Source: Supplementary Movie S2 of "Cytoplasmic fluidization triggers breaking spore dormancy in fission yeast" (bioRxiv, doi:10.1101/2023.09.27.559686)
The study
The authors use spores of the fission yeast Schizosaccharomyces pombe as dormant cells, add glucose to induce germination, and track fluorescent tracer particles to study the physical properties of the cytoplasm and what controls them.

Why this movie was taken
It is part of the basic description of germination. The cells express 40-nm GEMs, foreign self-assembling particles about 40 nm across carrying a Sapphire-type fluorescent protein; they appear as bright spots. Five columns show cells 0, 1, 2, 4 and 6 h after induction (glucose added to 2%, 32 °C); samples were collected at each time, so the columns need not show the same cells. Top row: differential interference contrast (DIC), apparently a still image. Bottom row: spinning disk confocal fluorescence, one image every 100 ms for 10 s. The printed clock is in seconds and runs within each recording; it is not germination time. Playback is 20 frames per second. Scale bar 10 µm.

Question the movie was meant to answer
How do the particles move inside the cells at each time after germination induction, and does this movement differ between the times?

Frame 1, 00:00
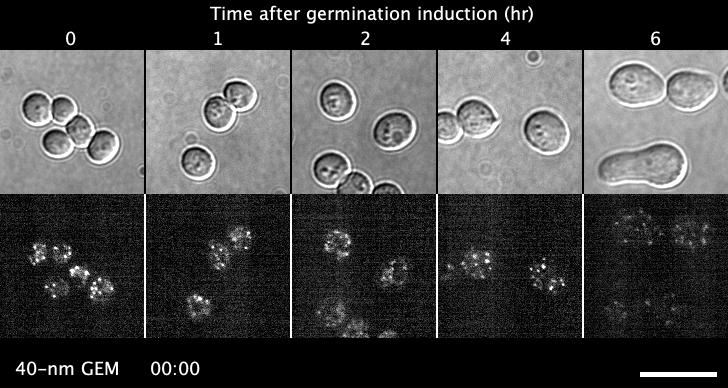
Fission yeast spores are dormant cells sealed in a thick, resistant wall, with low metabolism and a cytoplasm packed with ribosomes, proteins and stored solutes such as trehalose. Glucose wakes them: in work on this yeast, sensing through cAMP and protein kinase A starts breakdown of trehalose, followed by swelling and then polarized outgrowth [PMC12109108]. The GEMs have no known partners in the cell, so their thermal jiggling should report how freely something a little larger than a ribosome can move. Tight crowding, a gel-like or viscous cytoplasm, or low metabolic activity could each hold them still.

The five samples span that awakening. At 0 h the spores are compact, about 4 µm across; by 2 and 4 h the cells are larger but still rounded, and at 6 h they are much bigger, one having pushed out a broad germ tube. GEMs are scattered through the cytoplasm at every stage, leaving gaps, as in one 2 h cell, that are probably the nucleus or a vacuole. Spots are crisp and bright in spores but faint at 6 h. Growth should thin out the number of particles rather than dim each one, so faster movement smearing them within an exposure, or fewer mature fluorophores per particle, is likelier. A single frame cannot show mobility; the coming seconds will.

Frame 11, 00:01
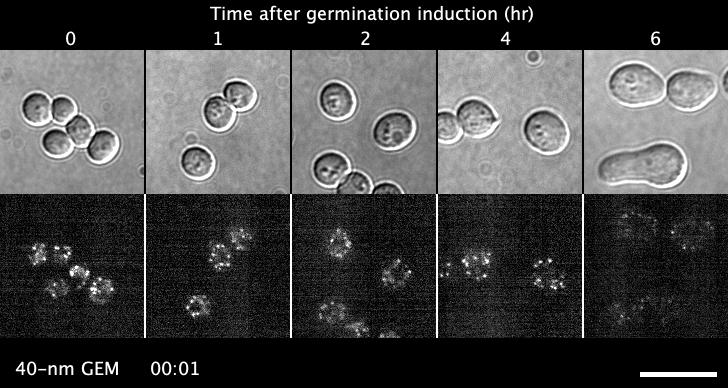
The dormant cytoplasm is holding its GEMs nearly in place, while in germinating cells they wander. At 0 h, each spore keeps almost the same constellation of spots over about a second, so particles are moving less than roughly a spot's width. By 1 h, spots within still-compact cells have changed arrangement, suggesting that the cytoplasm loosens before obvious outgrowth. At 2 h the pattern is redrawn within a few hundred milliseconds, and at 6 h few faint spots can be matched from one image to the next. At 4 h the picture is mixed: some bright spots shift while others stay nearby, perhaps because they are larger aggregates or hemmed in locally.

In one 2 h cell, GEMs rearrange around a persistent dark region, supporting an organelle that excludes them. The rearrangement looks undirected, as expected of diffusion. Lower viscosity, less crowding or renewed metabolic stirring could each free them; this interval cannot separate these. Spots also drop out of focus, so matching is uncertain.

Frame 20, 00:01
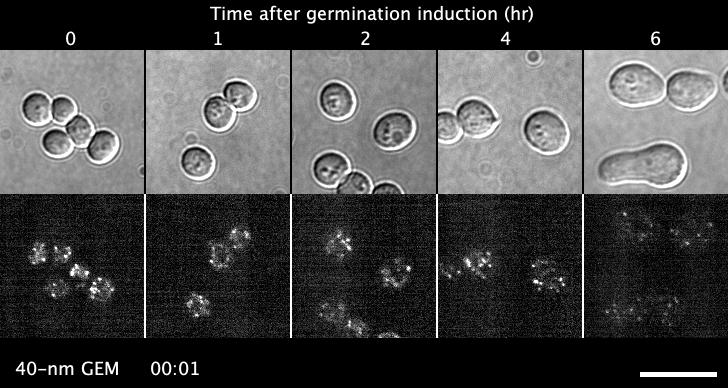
The contrast between caged and wandering particles holds over about another second. In the dormant spores, GEMs keep essentially the same constellation, now for roughly two seconds in all, so the cytoplasm is not merely slowing them briefly but confining them to small neighbourhoods. One lower spore is a partial exception, having lost one of its edge spots. At 1 and 2 h, spots keep rearranging within cells whose signal as a whole stays put, so the particles are moving through the cytoplasm rather than the cells drifting.

The germinating cytoplasm is not uniformly free, though. In one 2 h cell, GEMs still rearrange around the dark centre, and a bright spot lingers at its edge; a bright spot in a 4 h cell also stays near one side while its neighbours shift. These may be clustered particles or ones trapped between organelles. At 6 h, discrete spots appear in changing places, so motion smear alone does not explain the faintness; fewer mature fluorophores per particle, or greater depth, could contribute.

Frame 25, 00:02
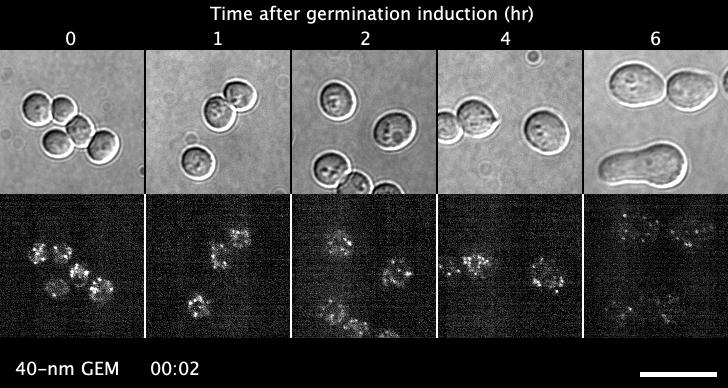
The 1 h cells look intermediate: their cytoplasm has begun to release GEMs, but not all equally. In the lower cell of the touching pair, a short row of particles near one edge breaks up within about 200 ms, and spots then appear along another side; a bright spot in its partner stays nearly put for several images before fading. Such mixed behaviour could mean that loosening is patchy, or that brighter spots are clusters, which diffuse more slowly.

GEMs in the isolated 1 h cell stay around a dark centre, probably the nucleus, since particles this size generally cannot pass nuclear pores.

Over this half second the 6 h pattern is largely redrawn. At 2 h, a bright group at one edge of the upper cell thins but leaves a bright spot there, and the edge spot in the dark-centred cell wanders by roughly half a micrometre without leaving the rim. Most resolved spots in dormant spores hold their places, though the lower spore loses a second one. Known GEM diffusion in growing fission yeast, about 0.3 µm² per second [PMC10027447], would carry particles nearly a micrometre in this time, so those two lingering spots are probably on the slow side.

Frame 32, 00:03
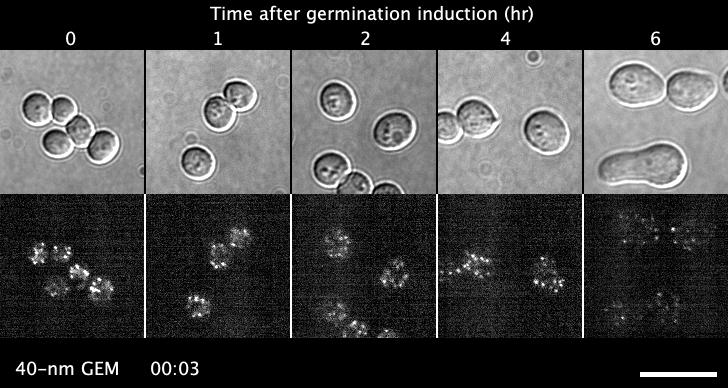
The germinating cytoplasm lets GEMs share chance groupings and then fall apart again. In the upper 2 h cell, the bright spot left at the edge holds for several more images, thins to separate spots and has largely dispersed by the end. It had been there for about a second, which is long for free particles, so it was probably a few slower GEMs, or several passing through the same place in turn, rather than one stable aggregate. Its neighbour's particles keep changing places around a dark interior, which fits an organelle they cannot enter.

At 4 h, spots briefly line up across one cell and into the cell touching it. GEMs should not cross the cell walls, so this is probably coincidence, perhaps helped by an organelle edge, rather than a transport track. At 6 h, a bright spot appears beside the contact between two cells, probably a particle entering focus.

Dormant spores still hold most of their constellation after about three seconds, which makes confinement more convincing than a momentary pause.

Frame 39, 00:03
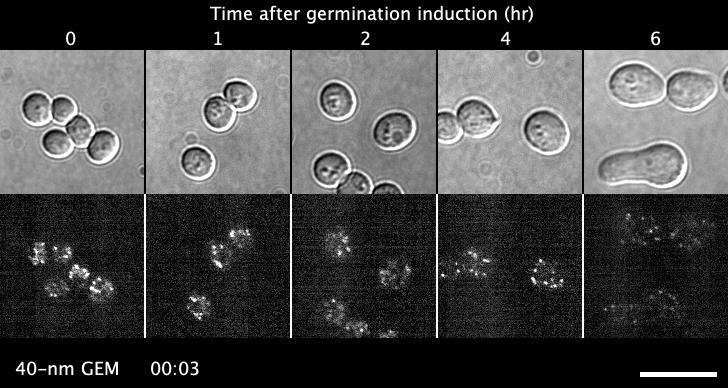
GEMs in germinating cells now show their freedom in depth as well as sideways. In the 2 h cell with the dark centre, particles brighten along one edge, stay for several images, then dim into haze, probably by diffusing out of the thin optical section. In dormant spores, most spots flicker in brightness but stay in place and in focus, so they seem held in all three dimensions. That argues against particles being merely pinned to a surface, and fits a cytoplasm that is stiff or crowded throughout.

At 4 h, the bright group in the cell beside its neighbour tightens, then opens into separate spots. The line seen earlier across the two cells is lost, which supports coincidence over a track.

At 6 h, faint GEMs appear in both the germ tube and the rounded spore body, so the new outgrowth contains particle-accessible cytoplasm; no flow from one to the other can be followed.

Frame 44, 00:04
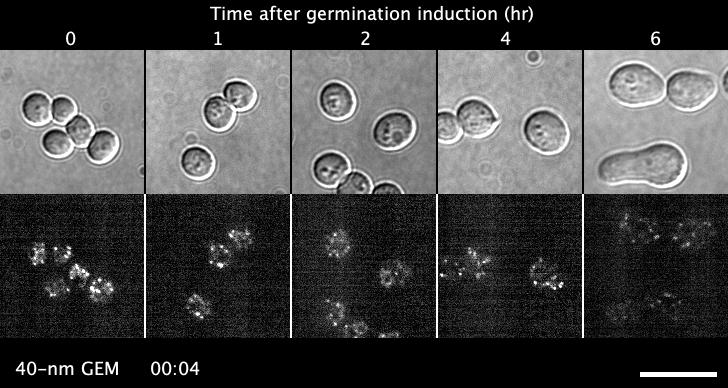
The 4 h cytoplasm keeps its GEMs unevenly spread around a region they rarely enter. In the separate 4 h cell, a row of particles along one edge has been there since the first second and persists through this half second, while the few spots on the opposite side dim. The middle of the cell stays nearly free of bright particles, so a large organelle probably crowds them to the periphery there. The row's members shift and regroup, so nothing suggests a fixed structure; directed transport would need individual tracks, which cannot be followed here.

Not every particle is equally free. In the 4 h cell cut off by the field edge, one bright GEM spot holds its place throughout, while spots in the touching cell regroup. It may be a cluster or locally trapped, so mobility at one time point is probably a broad distribution.

At 2 h, crisp spots in one cell dissolve largely into haze, and at 6 h few spots can be matched. Dormant spores still keep most of their constellation after about four seconds, although the lower spore that lost two spots now shows a new one at another edge, so its particles are not entirely fixed.

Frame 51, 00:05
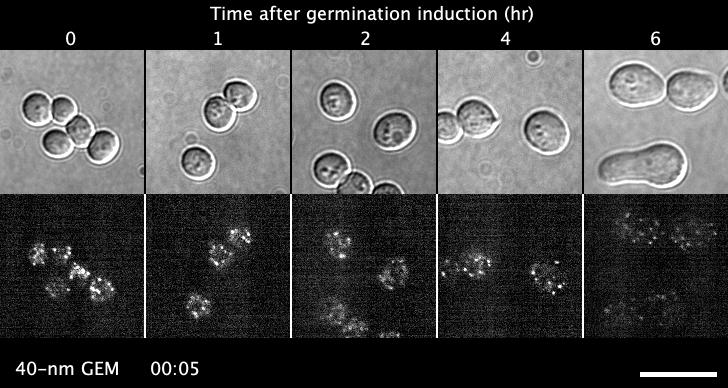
The 4 h cytoplasm loosens an uneven arrangement that had lasted for seconds. In the separate 4 h cell, the row of GEMs along one edge persists for most of this half second and opens only in the last few images, when spots appear round the rest of the periphery; the middle stays almost empty, so the central obstacle remains. Such slow evening-out is compatible with undirected motion in narrow space between an organelle and the cell edge.

In the upper 2 h cell, GEMs go from mostly haze to several crisp, bright spots, while those in a lower cell fade into haze. Opposite changes in the same field argue against bleaching or a focus shift and fit particles exchanging in depth, or briefly slowing enough to stay sharp within an exposure. In the dark-centred 2 h cell, one spot sits within the gap and hardly moves for several images before fading, probably lying above or below the organelle.

At 1 h, GEMs in the lower cell of the pair form a broken ring around a dark centre, probably the nucleus. Its bright edge spot gives way to others around the rim, suggesting that the space around the organelle is now passable.

Dormant spores largely retain their constellation after about five seconds, so particles still show little net escape.

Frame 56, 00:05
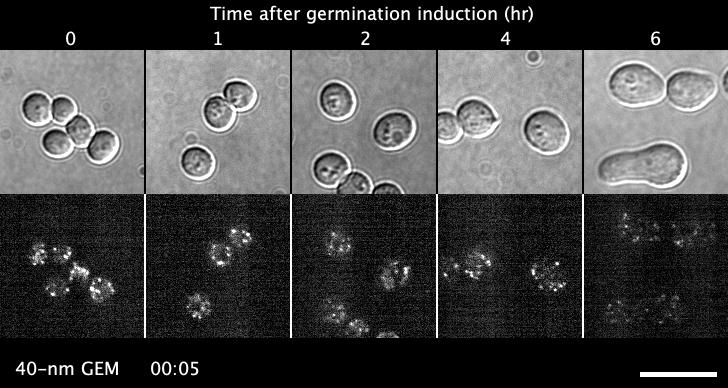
The germinating cytoplasm lets GEMs gather abruptly but lingers unevenly over letting them go. In the 2 h cell with the dark centre, an elongated bright patch appears at one edge within about 100 ms and is still there some 200 ms later. Arrival that sudden suggests particles entering the optical section, while persistence suggests a pocket between organelle and cell edge that slows their exit, or a few GEMs clustered together. A fainter spot within the dark region probably lies above or below the organelle, so it need not contradict exclusion.

The upper 2 h cell loses its brightest spots while a lower one regains discrete spots from haze, reversing the previous exchange and again fitting movement in depth.

At 1 h, GEMs in the lower cell of the pair sharpen into a ring around the probable nucleus, and several bright ones stay along one rim, so access there does not mean full freedom. Dormant spores keep most of their constellation.

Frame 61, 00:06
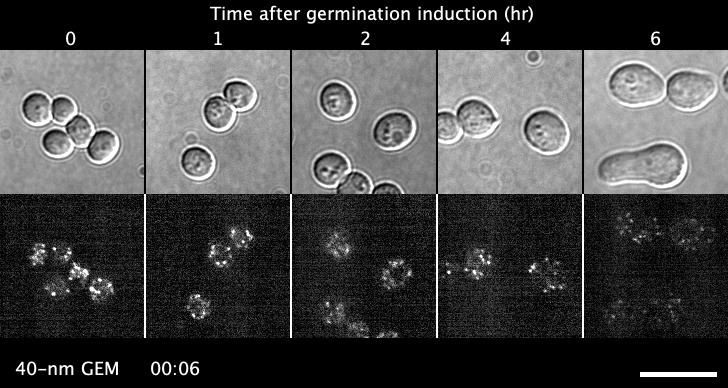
The germinating cytoplasm releases even its brightest GEM gathering quickly. In the 2 h cell with the dark centre, the elongated patch at one edge thins within about 100 to 200 ms, and by the end separate particles ring the dark region. That weakens my earlier suggestion of a slow pocket or a stable cluster; a few GEMs passing through focus together now seems likelier. The ring outlines the excluded organelle more completely than before, though a faint spot still crosses the centre briefly, probably above or below it.

At 1 h, GEMs in the isolated cell also settle into a ring, so cytoplasm all round the probable nucleus contains particles. At 4 h, the cut-off cell's bright spot shifts only slightly while its neighbour's particles regroup, so slow and fast GEMs still coexist. At 6 h, spots in one of the touching cells blur into haze. Most dormant spores keep their constellation after about six seconds; one loses some spots to haze, perhaps through slight local motion or signal flicker.

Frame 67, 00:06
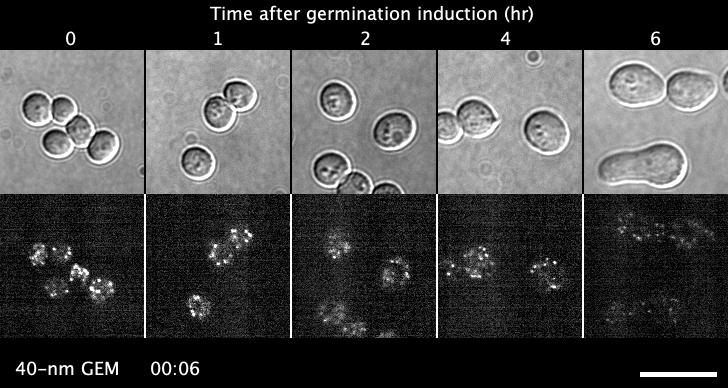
The 1 h cytoplasm still restrains its GEMs more than the 2 h cytoplasm does. Over about 600 ms, the upper cell of the 1 h pair keeps several bright particles near one edge with only small rearrangements, while its partner keeps a ring around the probable nucleus even as the bright spots on it change. Early loosening therefore probably permits local steps before wide exploration. In the isolated 1 h cell the ring becomes lopsided, so "settle" in my last note was too strong.

At 2 h, GEMs in the upper cell gather toward one side, hold that loose group for a few images, then begin to spread. A lower cell's crisp spots dissolve into haze within about 200 ms, and the complete ring in the dark-centred cell breaks into uneven arcs, consistent with diffusion around an organelle and in depth.

At 6 h, a few spots briefly string along one cell near its neighbour, with no trackable direction. Dormant spores largely retain their constellation.

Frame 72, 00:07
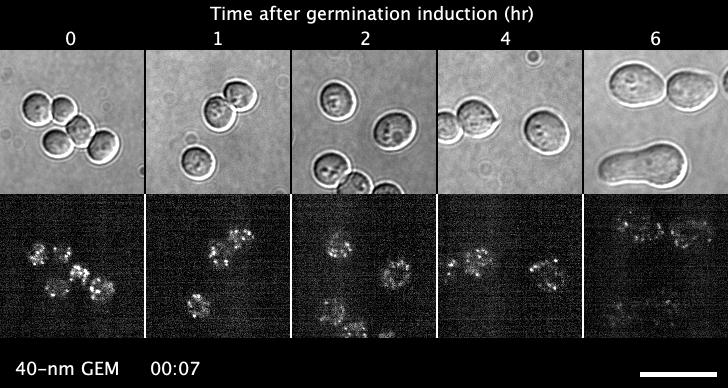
The germinating cytoplasm reshuffles its GEMs around obstacles, but parts of it can hold a grouping for several hundred milliseconds. In the dark-centred 2 h cell, uneven arcs close again into a nearly complete ring by the end, so the excluded organelle has stayed put while the particles around it redistributed. In the upper 2 h cell, the loose group does not keep spreading. Its GEMs form a crescent along one edge that lasts about 400 ms, with individual spots changing within it. An organelle filling the other side could confine them there, though chance grouping remains possible.

At 4 h, the cut-off cell's long-lived spot dims but keeps its place, as it has for about a second, while other bright spots gather and regroup beside it. Slow and faster particles therefore share one small region, and the dimming probably reflects a shift in depth. At 6 h, a short row of spots appears across the rounded spore body for about 200 ms, then disperses, and particles in one touching cell come to lie mainly around its periphery. Dormant spores still keep most of their constellation after about seven seconds.

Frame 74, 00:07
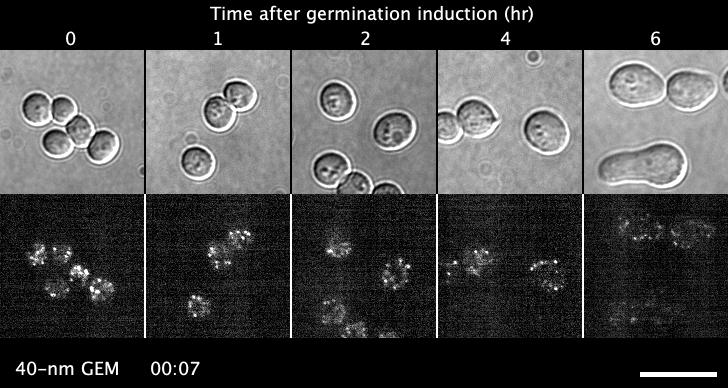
The 4 h cytoplasm moves some GEMs much less than others over the same 200 ms. In the separate 4 h cell, three bright spots at the periphery stay within about a spot's width, while fainter ones between them rearrange into an arc around a darker interior. In its rounded neighbour, two bright spots also stay near one edge, but another at the opposite side fades. At the diffusion rate known for growing cells, a particle would typically step about half a micrometre in this time, so the steady spots are probably slower: small clusters, or GEMs restrained between an organelle and the cell edge. The interval is too short to call them trapped.

At 2 h, the upper cell's crescent contracts to a compact patch with haze beside it, so that grouping was not a fixed structure. In the dark-centred cell, spots sharpen around the ring while the organelle still excludes them. At 6 h, the spore body's spots fade and one appears in the germ tube, too briefly to show transport. Dormant spores barely change.

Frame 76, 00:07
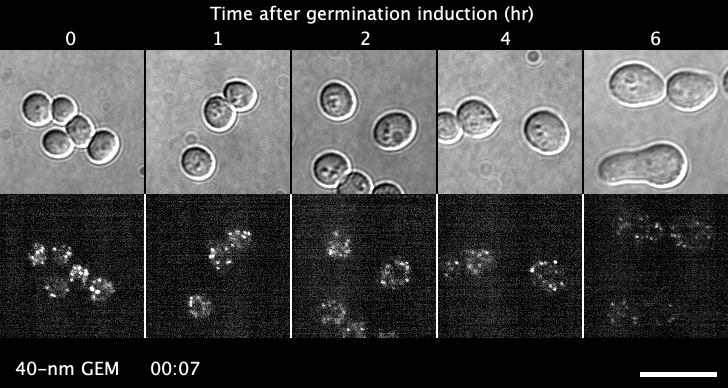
The 2 h cytoplasm lets its GEMs escape a close grouping within about 200 ms. In the upper cell, the compact patch opens first into spots along the lower side and then into particles scattered further across the interior. An organelle may have narrowed the space there, but it did not seal them in. In the dark-centred cell, a bright patch at the rim spreads into an arc. The particles have moved along the edge of the excluded organelle or exchanged in depth.

At 4 h, slow and fast GEMs again coexist. The cut-off cell's brightest spot stays nearly put. In the separate cell all three bright peripheral spots are still in place, each having moved no more than about 0.25 µm in 400 ms, and the upper one has occupied the same place, apart from one dim spell, for about two and a half seconds. Their slowness is therefore lasting rather than momentary, as expected of a cluster or of GEMs held between an organelle and the cell edge.

At 6 h, separate faint spots sharpen in both the spore body and the germ tube, with no visible flow between them. Dormant spores still keep nearly the same constellation.

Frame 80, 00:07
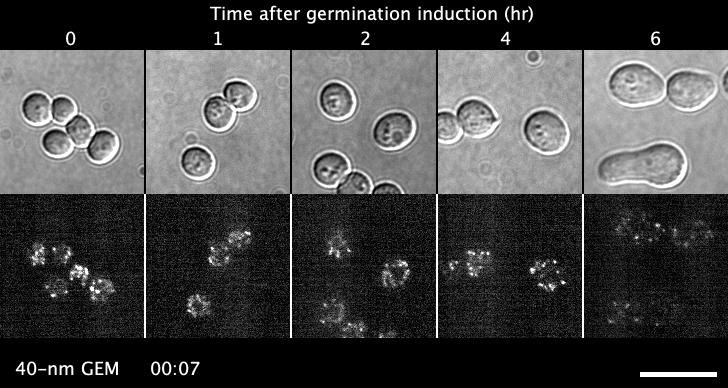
The 2 h cytoplasm evens out its GEM distribution more slowly than it reshuffles individual particles. In the upper 2 h cell, scattered GEMs thin out over about 400 ms until most bright ones again lie along the lower side, where 70 to 90% of the bright signal has stayed for over two seconds even as single spots changed. A bulky organelle on the other side could do this. It is not required, because at the rate known for growing cells, about 0.3 µm² per second [PMC10027447], a lopsided crowd in a cell this size would itself take two to three seconds to even out. In the dark-centred cell, spots rearrange into an almost continuous ring, and a smaller gap briefly opens beside the main one, possibly a second organelle such as a vacuole.

At 4 h, the cut-off cell's brightest spot fades within about 100 to 200 ms and bright spots reappear by the end, so that spot was not durably trapped. Its neighbour's haze sharpens into separate particles. In the separate cell the upper peripheral spot still has not moved.

At 6 h, the spore body loses most visible GEMs while a few remain in the germ tube, with no sign of transfer. Dormant spores still hold their constellation.

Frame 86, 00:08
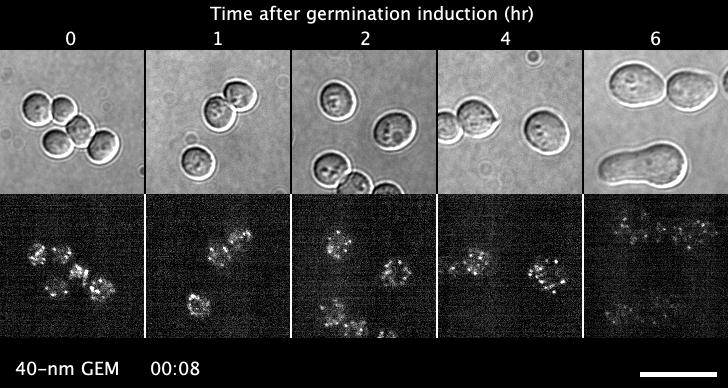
The germinating cytoplasm lets GEMs refill space they had seemed to be kept out of. In the upper 2 h cell, spots along the lower side blur into haze, regroup there briefly, then spread until crisp particles lie across the interior and along the upper and right edges. This favours a lopsided crowd slowly evening out over a bulky organelle: whatever lies there leaves room for particles, at least above or below it. In the dark-centred 2 h cell, the ring breaks into arcs, re-forms and becomes patchy again, while its gap mostly persists, as expected of a real excluded organelle.

At 4 h, a bright spot in the cut-off cell lasts about 300 ms, fades within 100 ms and is replaced by another by the end, consistent with exchange in depth. In the separate cell, by contrast, bright particles line the periphery round a nearly empty interior and the upper one keeps its place. At 6 h, one of the touching cells regains many faint spots while few stand out in the germ tube.

At 1 h, the isolated cell keeps its ring, with brightness shifting along it. Dormant spores still hold most of their constellation after about eight seconds.

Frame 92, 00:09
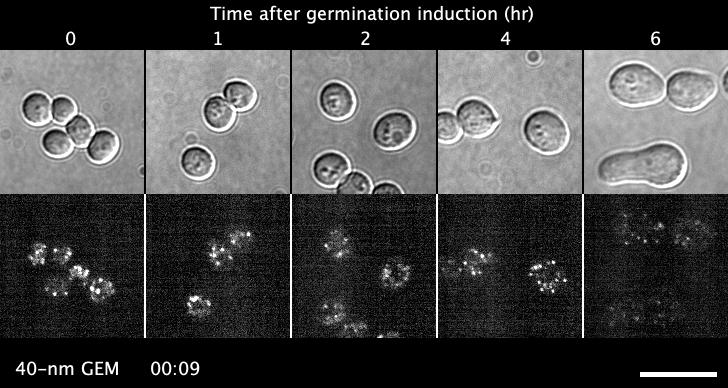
The germinating cytoplasm now regroups GEMs in the same cell where they had just spread out. In the upper 2 h cell, particles scattered across the interior give way within about 100 ms to a bright patch at the lower side. Over the next half second they rearrange repeatedly, with most bright spots still in that lower half. That return partly revives a bulky organelle above them, but since GEMs have crossed that region before, it would be only a partial obstacle. The dark-centred cell keeps its ring as individual spots change, so its excluded organelle remains the clearer barrier.

At 4 h, the cut-off cell's edge spot survives about 300 ms, then dissolves into haze. At 6 h, one touching cell gains crisp GEMs near the contact while its partner blurs, again fitting exchange in depth.

At 1 h, the pair's lower cell sharpens into a few bright spots. Dormant spores mostly keep their constellation after about nine seconds, although one lower spore loses spots to haze, so confinement there may not be absolute.

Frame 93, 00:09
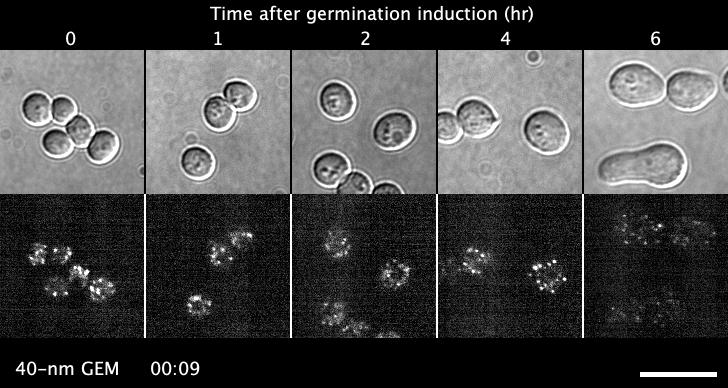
The 1 h cytoplasm lets its GEMs take small steps without yet redrawing the whole pattern, placing it between the dormant and 2 h states on this short timescale. In the lower cell of the pair, about five bright particles keep their order around the interior while shifting by about a spot's width or less. The isolated cell keeps a bright group on one side of its ring, and its probable nucleus still excludes them. In the pair's upper cell, one spot dims while the spot at the far edge stays.

The dormant lower spore holds two bright spots at its edge, but only one of them dates from the start. Two others from the first second are gone, and the second of the present pair arrived three to four seconds in. Confinement there is strong over a second but not absolute over ten.

At 4 h, several peripheral GEMs in the separate cell also hardly move, and the upper one has now stayed within about 0.2 µm for over two and a half seconds, so very slow particles persist well into germination, perhaps as clusters or hemmed in. At 2 and 6 h, fainter spots rearrange more, though so short an interval cannot rank the stages.

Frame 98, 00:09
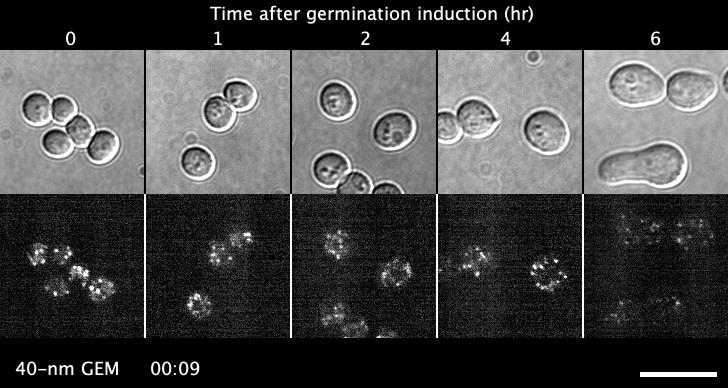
The germinating cytoplasm turns small GEM steps into new arrangements once about half a second has passed, but not for every particle. In the separate 4 h cell, most peripheral spots change spacing and partners, yet still lie around a darker interior, so they are slowed or channelled between an organelle and the cell edge. The upper spot alone stays where it has been for about three seconds, so it is either a large cluster or truly caged.

In the dark-centred 2 h cell, patches along the upper rim open within about 200 ms into a ring, then into arcs on both sides, and the excluded organelle stays put. At 1 h, particles in the pair's lower cell change pattern, but the upper cell's far-edge spot persists. Dormant spores largely keep their constellation.

At 6 h, GEMs brighten in one touching cell as they thin out in its partner, again fitting exchange in depth, while a bright spot gathers at one side of the spore body.

At 4 h the cut-off cell has now lost its bright spots, probably because its few visible particles have moved out of the optical section.

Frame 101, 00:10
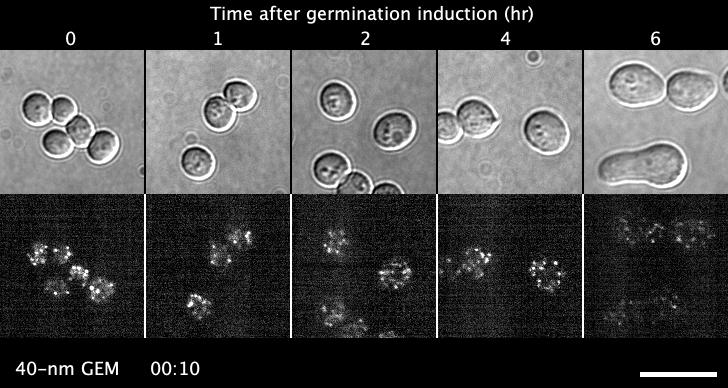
The dormant cytoplasm ends the recording with most of its bright GEMs still near where they began: about two thirds of them can be followed for the whole ten seconds, usually ending within half a micrometre. A few crept or were replaced, especially in the lower spore. Germinating cytoplasm lets particles redraw their pattern within a few hundred milliseconds. In the upper 2 h cell, spots briefly form a ring around a dark centre, then lie across it about 100 ms later, so any organelle there is at most a partial obstacle in this optical section. The dark-centred 2 h cell keeps its gap as GEMs sharpen along its rim.

At 1 h, the far-edge spot in the pair's upper cell resolves into at least two particles that rearrange without leaving that edge, so they take local steps rather than being fixed. At 4 h, the separate cell's peripheral GEMs regroup while the upper one stays in place to the end, about three and a half seconds in all.

Loosening thus seems to precede outgrowth, with mobility still uneven afterwards. Faint signal makes 6 h hard to rank against 2 and 4 h, and lower viscosity, less crowding and metabolic stirring all remain possible causes.

